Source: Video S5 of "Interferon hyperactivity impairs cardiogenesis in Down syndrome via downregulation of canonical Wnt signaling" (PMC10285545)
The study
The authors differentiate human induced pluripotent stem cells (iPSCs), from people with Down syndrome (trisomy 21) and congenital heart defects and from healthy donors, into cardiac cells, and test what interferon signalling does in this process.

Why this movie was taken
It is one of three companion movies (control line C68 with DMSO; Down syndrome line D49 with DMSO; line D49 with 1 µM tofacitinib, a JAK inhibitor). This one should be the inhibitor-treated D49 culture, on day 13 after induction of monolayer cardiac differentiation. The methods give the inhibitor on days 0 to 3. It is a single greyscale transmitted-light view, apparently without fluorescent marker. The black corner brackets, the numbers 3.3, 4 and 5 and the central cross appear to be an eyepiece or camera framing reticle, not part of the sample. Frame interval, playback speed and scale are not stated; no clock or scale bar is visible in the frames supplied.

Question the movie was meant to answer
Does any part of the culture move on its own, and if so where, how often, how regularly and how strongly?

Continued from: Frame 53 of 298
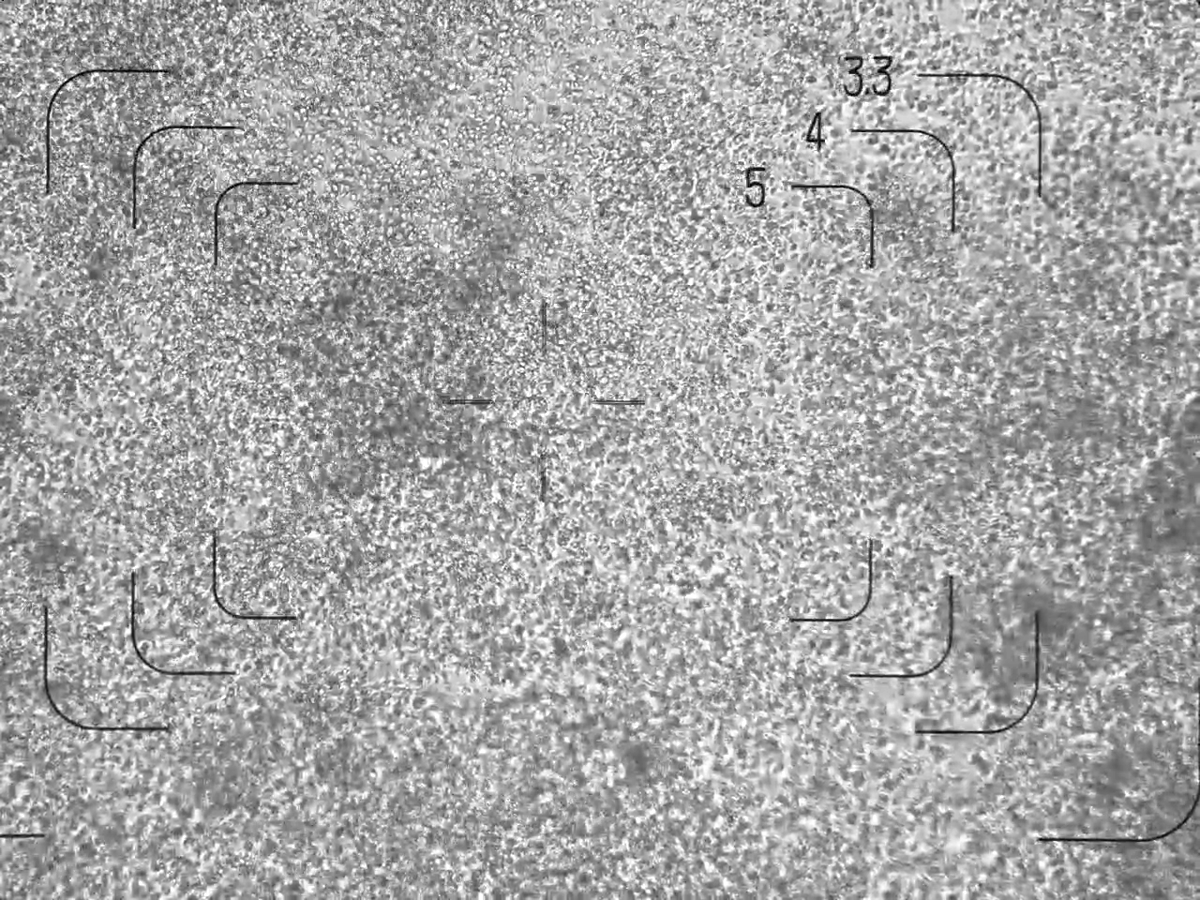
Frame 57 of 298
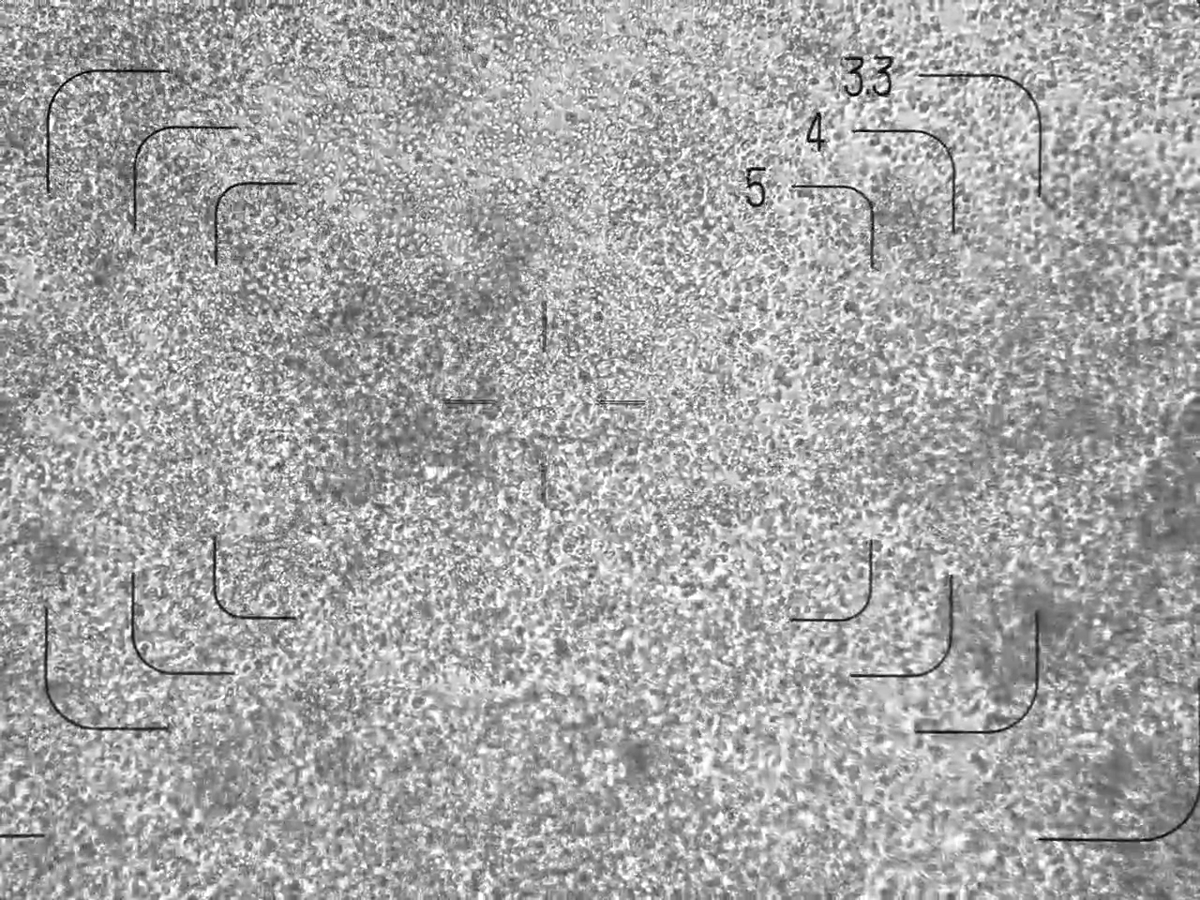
The cardiomyocyte network relaxes after the second of these beats. The bright body and dark patches of the central thick tissue slip back down and slightly rightward, away from the contracting patch up and to the left. They cover over half of the distance in two frame steps and then slow, with about a sixth of the pull still present at the current frame. Tissue near the lower margin, which had pulled only weakly this time, is already back at rest by about frame 55, and the right margin holds its place.

Shortening faster than relaxation is typical of cardiac muscle: calcium release is abrupt, whereas its removal and cross-bridge detachment take longer, and elastic neighbours and attachments then probably restore the layer. The slow tail could reflect late calcium removal or the viscous creep of passive cells, which motion cannot separate.

Two similar twitches in the same place suggest that a stable, coupled group is recruited each time.

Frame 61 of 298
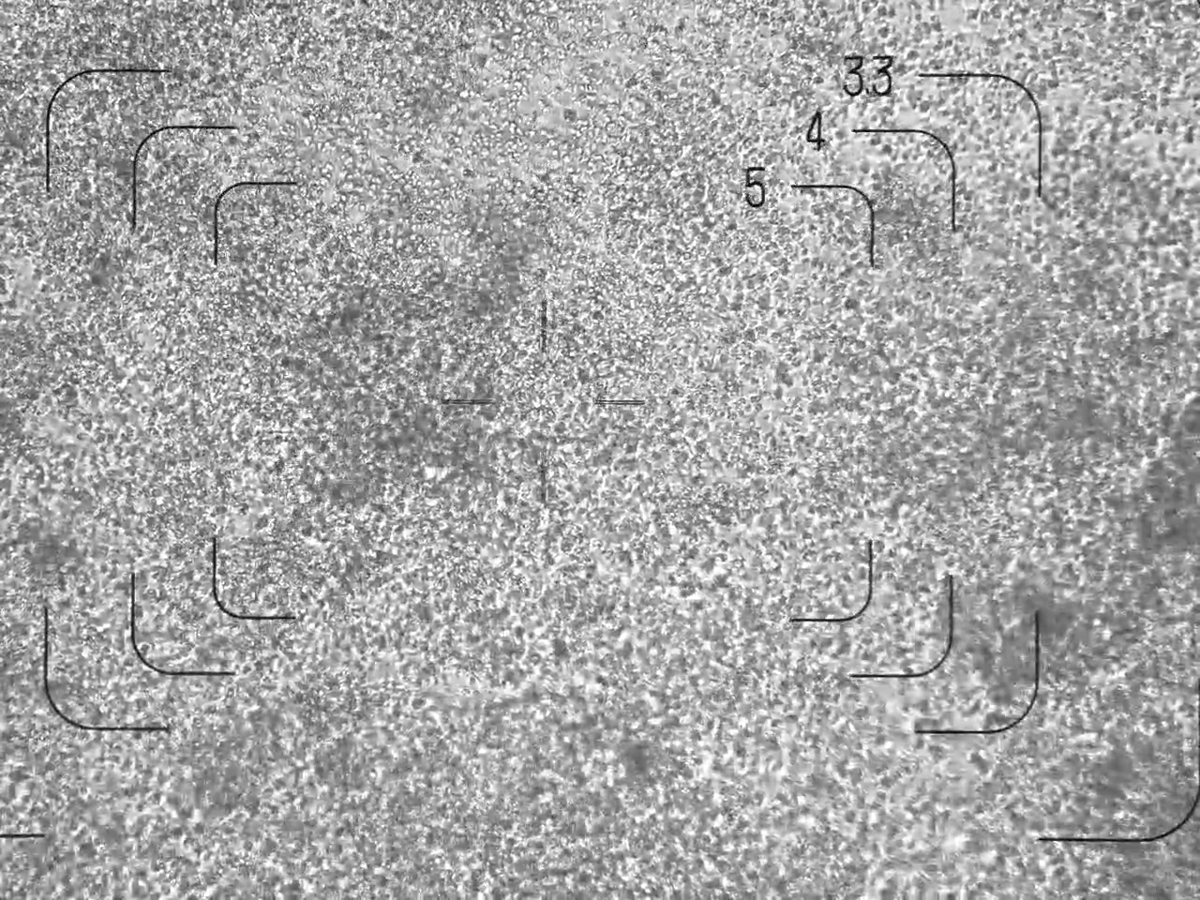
The cardiomyocyte network reaches rest only briefly and is already tightening again. The central thick tissue finishes its recoil at about frame 59, then by the current frame has crept back up and to the left by about a fifth of a full pull. Tissue near the lower margin turns at almost the same time and starts toward that margin, while the right margin holds still.

There is therefore no long flat pause in which elastic tissue alone sets the cells' positions. Either some cardiomyocytes begin to shorten well before the main twitch, perhaps as calcium starts to leak from or refill its stores, or cells outside the most active patch contract first and tug on it. That both areas begin together favours a shared signal over chance, but the impulse itself is invisible in transmitted light.

If the 12-frame spacing holds, the next abrupt contraction should start near frame 65; a clearly early or late one would point to an irregular pacemaker or failed conduction.

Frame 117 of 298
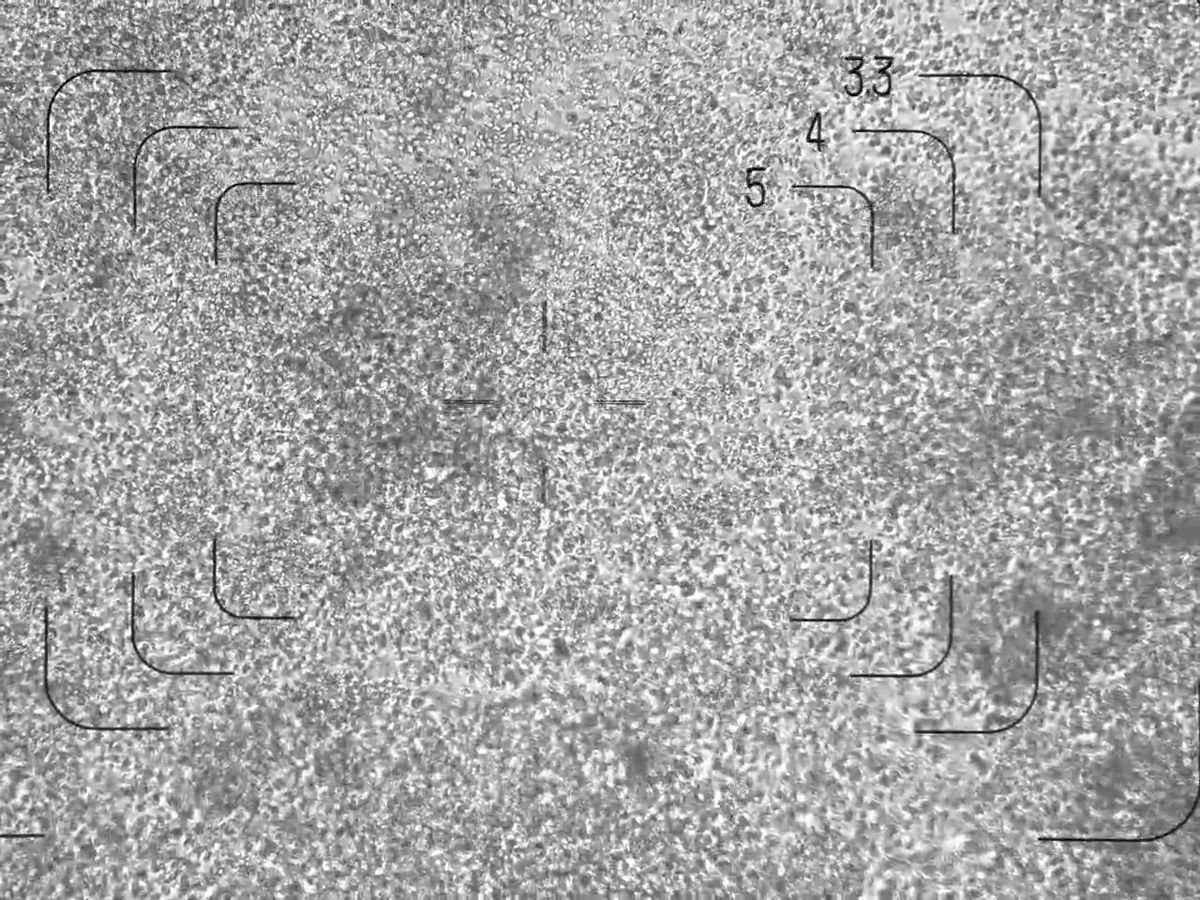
The cardiomyocyte network keeps a steady rhythm: the main patch contracts at about frames 65, 77, 89, 101 and 113, every 12 frames, with none missed or added. Each pull draws the central tissue and its bright body up and to the left by nearly the same distance, and each recoil returns them to the same place, as they are again doing at the current frame. Such constancy suggests one pacemaker and reliable conduction through the main patch.

The tissue near the lower margin follows a different pattern. It is pulled strongly toward that margin before the beats at 77 and 113, at about a third of that strength before 89, and more weakly still before 65 and 101: strong, medium, weak, repeated every three beats. Its timing is locked to the main patch, so it probably receives the same impulse, but some of its cells may fail to respond in two cycles of three because they recover too slowly. A slower local pacemaker locked to every third beat could look the same.

Repeated pulling causes no visible compaction or tearing, and the right margin stays nearly still.

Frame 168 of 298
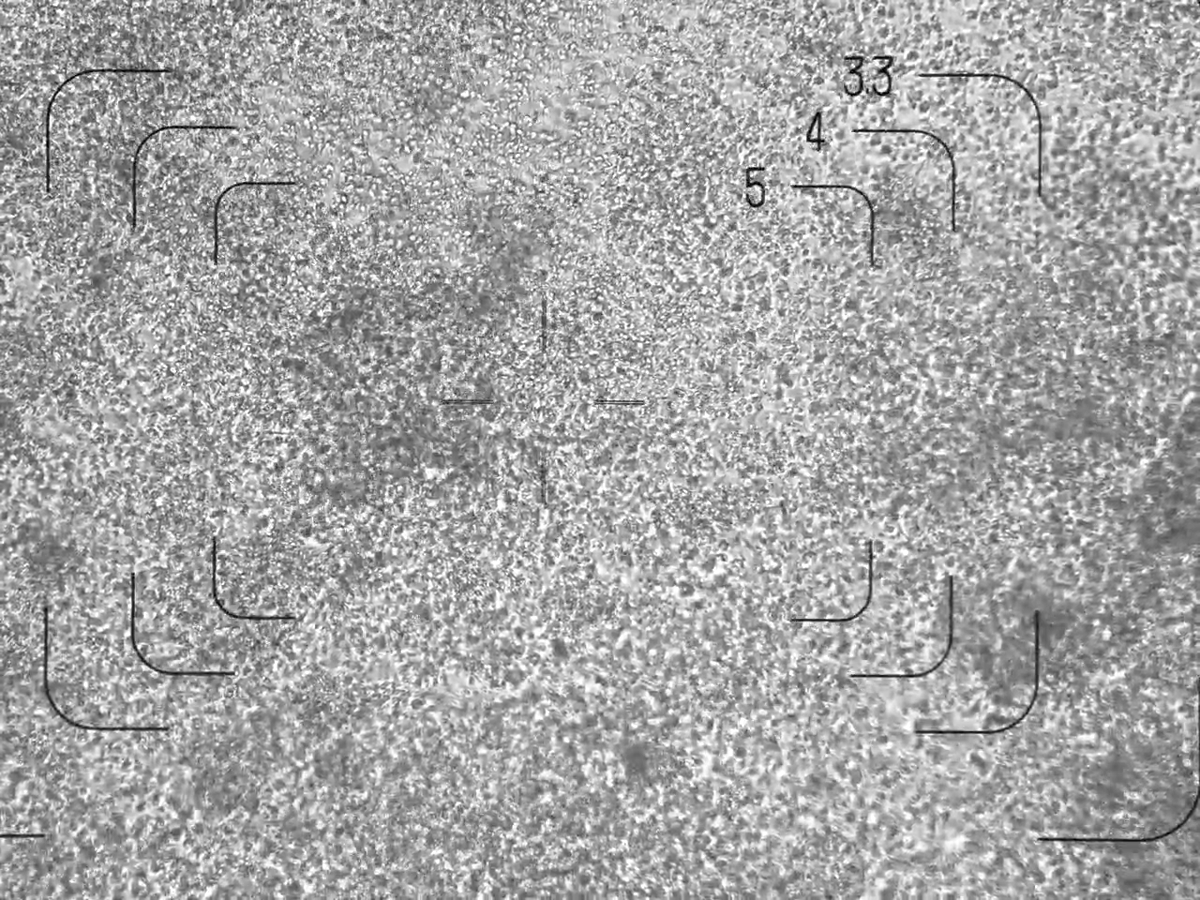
The cardiomyocyte network keeps beating without change of rhythm, place or direction of pull. The main patch contracts at about frames 125, 137, 149 and 160 to 161, and by the current frame the central tissue has recoiled and is beginning its slow creep toward the next beat. The strength varies by only a few per cent.

Such repeatability suggests that in the main patch each cycle's calcium entry and release is balanced by reuptake and export: calcium build-up would tend to leave residual tension, and depletion would weaken the twitch. Neither is evident there.

The tissue near the lower margin again runs through its three-beat sequence, pulling at medium strength before 125, weakly before 137, strongly before 149 and at medium strength before 161. A balance that takes three beats to repeat would fit cells that recover excitability or refill calcium stores too slowly to answer every impulse fully. The order has held since the start, so this is a stable pattern rather than random failure. The right margin stays nearly still.

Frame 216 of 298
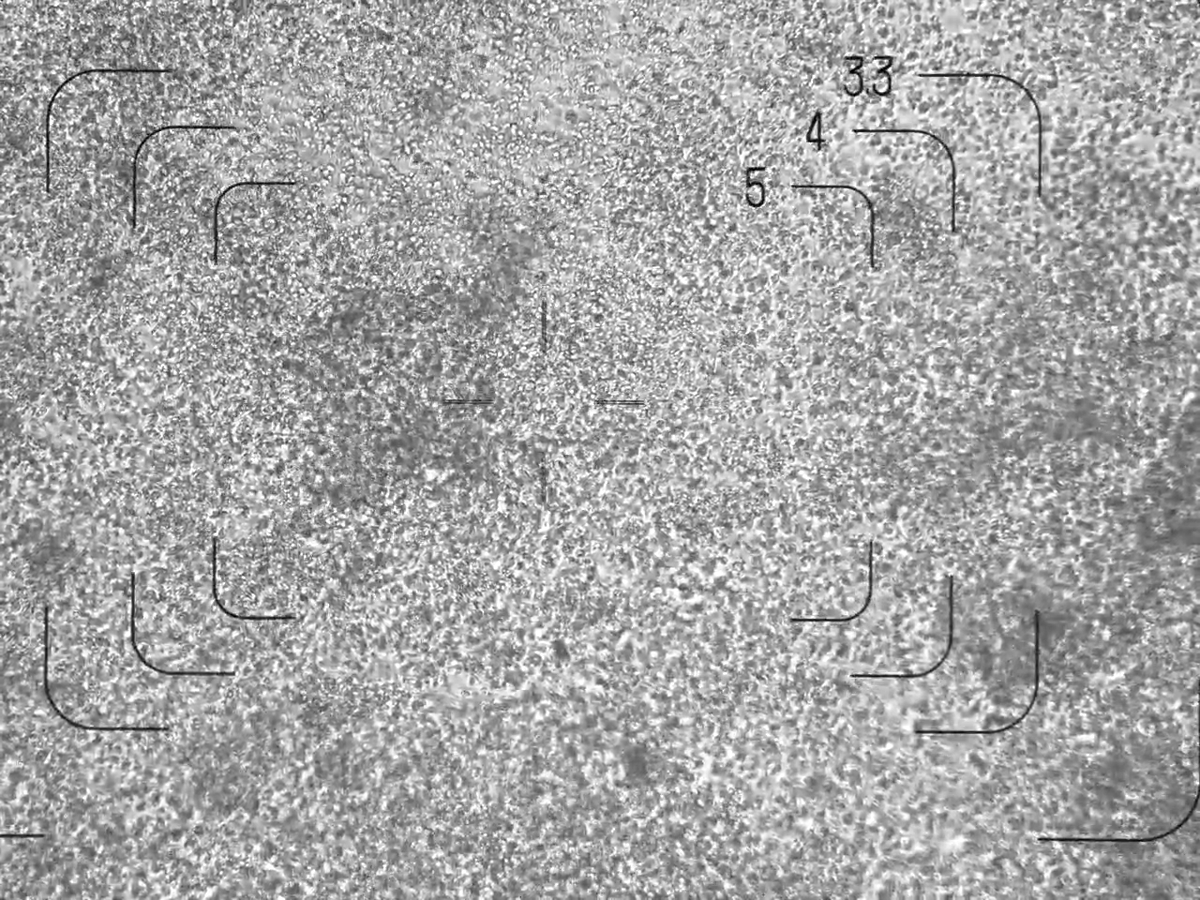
The main patch stays in rhythm, with beats at about frames 173, 185, 197 and 208, but the lower-margin tissue breaks its pattern. It pulls strongly before 185 and at medium strength before 197, as its three-beat sequence predicts. A weak pull is due next; instead it moves early and hard, reaching about three times the expected distance by frame 207, and then does not let go. Through the current frame it remains displaced toward its margin by more than a third of a strong pull, with no release.

This looks like a local arrhythmia: perhaps an extra impulse, or calcium that is not cleared, so that the patch relaxes only partly. Neither can be seen directly.

The central tissue moves about 30% less at the beat near 208. The squeeze in the main patch, up and to the left, falls less, so the muscle there probably contracted almost normally while the lower patch tugged the tissue between them the other way. The timing of the main pacemaker is not disturbed. The right margin stays nearly still.

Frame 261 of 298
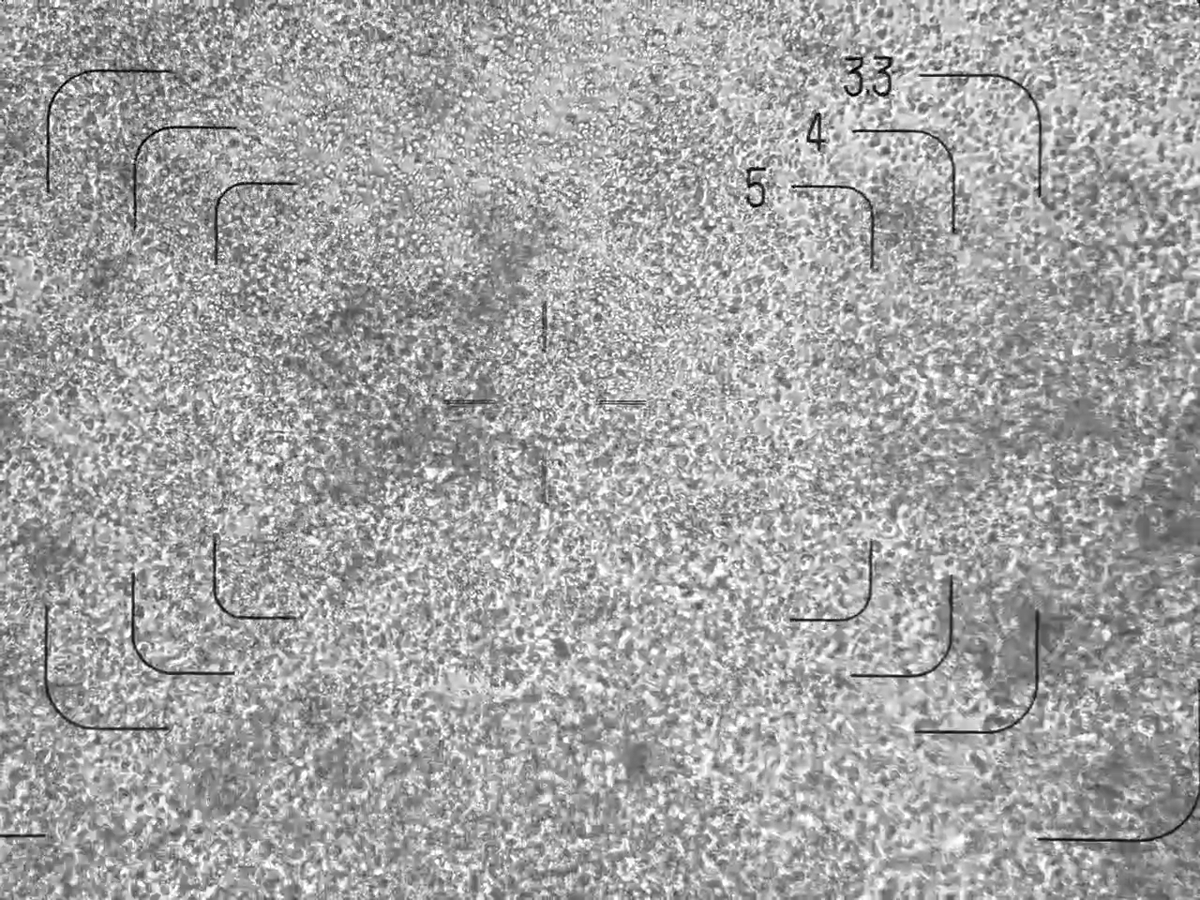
The lower-margin tissue goes on holding its partial pull, then recovers, while the main patch beats on time at about frames 221, 233, 245 and 257. The lower tissue stays displaced until about 222, is drawn farther toward its margin to about 230, out of step with its usual place just ahead of the main beat, and lets go by 235. It has failed to relax fully for nearly 30 frames. At frame 227, when the main patch is relaxed, the central tissue sags past its ordinary resting place toward the lower patch, showing that the lower cells still carry tension.

The lower patch then pulls strongly before 245 and at medium strength before 257, as if its three-beat sequence had restarted. A disturbance that stops and gives way to the old pattern suggests a temporary upset of excitability or calcium handling, not injury.

The main patch's pulls are back to full size, so its single weaker drag on the centre near 208 was brief. Rhythm there never shifted, which argues that its pacemaker does not depend on the lower cells.

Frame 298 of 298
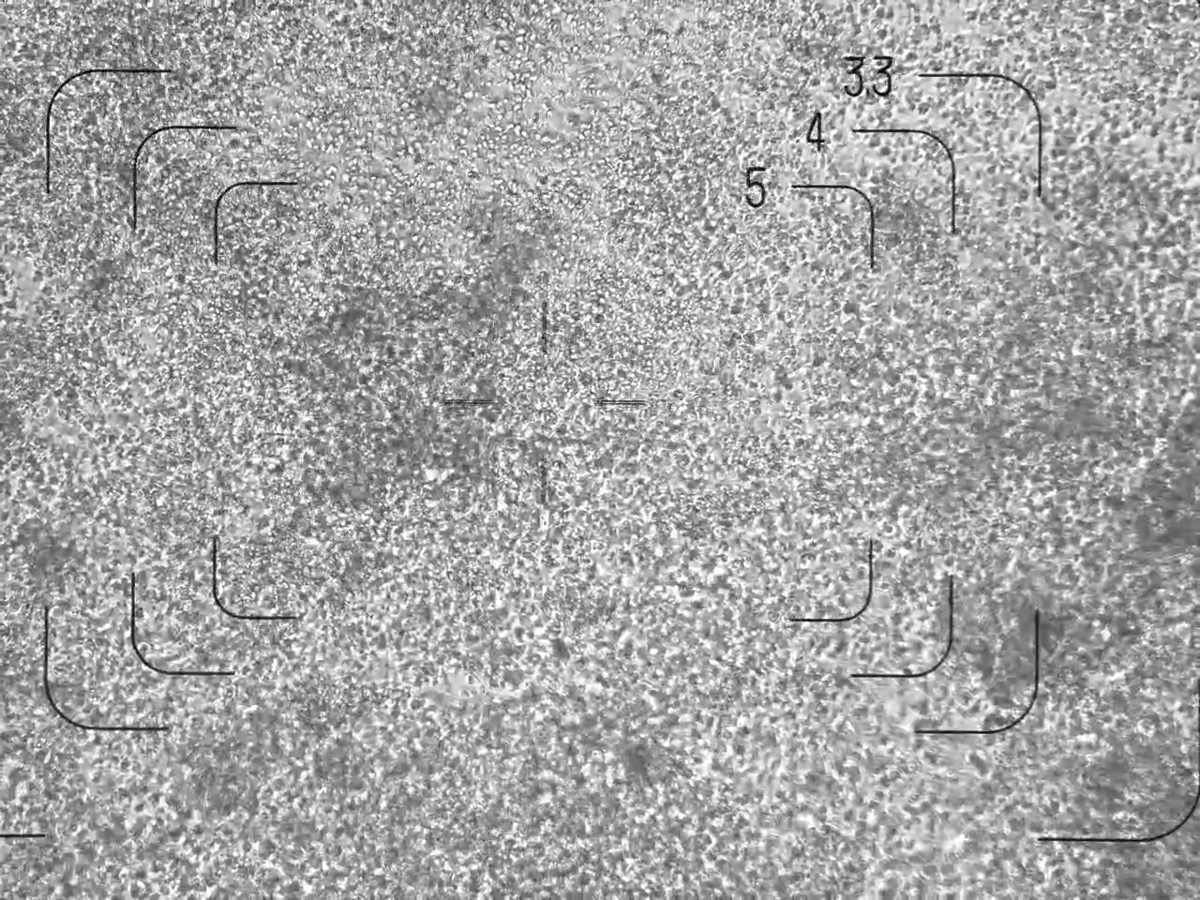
The cardiomyocyte network beats three more times, at about frames 269, 281 and 293, and ends the movie at its momentary rest. The central tissue creeps, is pulled abruptly up and to the left, and by the last frame has recoiled to its usual place. Intervals are again 12 frames and the pulls are as large as at the start of the movie, so there is no sign of exhaustion.

The tissue near the lower margin pulls weakly before 269, strongly before 281 and at medium strength before 293, so the three-beat order is fully restored after its earlier irregular stretch. The sheet therefore contains at least two contractile areas: a main patch that answers every cycle equally, probably under one dominant pacemaker, and a lower patch locked to it in time but responding fully only every third beat. Weak coupling, slow recovery or too few cardiomyocytes between them could explain this.

A functioning contractile network formed despite early JAK inhibition; whether inhibition improved it requires the untreated D49 movie.

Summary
Within this sheet of D49 iPSC derivatives, coupled cardiomyocytes beat in at least two places. The main patch, up and to the left of centre, contracts 25 times, about every 12 frames from frame 5 to 293, with none missed. Each beat squeezes that patch by up to about 8% of its area, drags the central tissue toward it by up to about 1.5% of the field width, and stretches a band at the centre-right and below the centre by about 5%. A slow creep comes first, then an abrupt pull within about a frame, then a quick and a slower recoil lasting about six frames; true rest is only momentary. A second patch near the lower margin pulls the opposite way, slightly ahead of each main beat, in a repeating strong, medium, weak order. It goes out of order from about frame 206 to 235, staying partly contracted, then regains the pattern. Action potentials, calcium and sarcomere shortening are inferred, not seen. The sheet ends in its original arrangement, without visible tearing.

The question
Largely answered. The culture moves on its own, broadly through its upper-left and central parts and in a smaller area near the lower margin; the right margin is nearly still. The main rhythm is regular to within a frame. The beating rate in real time is unknown, and force was not measured. A coding artefact is unlikely: the reticle never moves, and the companion movies show different periods. In the movie that should be untreated D49, small shifts of at most about 0.4% of the field width come every 37 frames; in the presumed healthy control, pulls as large as here or larger come about every 16. So the treated field beats about three times as often as the presumed untreated one, and moves several times farther. This fits a benefit of early tofacitinib, but it compares single fields whose identities are inferred from file order and whose frame intervals are assumed equal.

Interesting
First, the lower patch responds fully only every third main beat. Its cells may recover too slowly for each impulse, coupling between the patches may be poor, or a slower pacemaker may be locked to the main one. The pattern is clear; its cause is a guess. Voltage and calcium dyes over both patches, with pacing at slower rates, would separate these: slow recovery predicts equal beats when paced slowly.

Second, that patch once failed to let go for nearly 30 frames, and the central tissue was tugged toward it while the main rhythm continued. An extra impulse or delayed calcium removal could do this. One episode was seen. Longer recording with calcium imaging, in treated and untreated D49 and in control cells, would show whether such episodes recur and whether trisomy or the drug changes them.

Third, tissue creeps toward the contracted position before each abrupt pull. The presumed control does so too, so this is probably not special to D49. Fast and slow contraction phases are known in other iPSC-derived cardiomyocyte sheets (PMC7511828), where contraction can start at several sites. Mapping displacement and voltage at high frame rate would show whether the creep is local shortening or distant cells pulling.

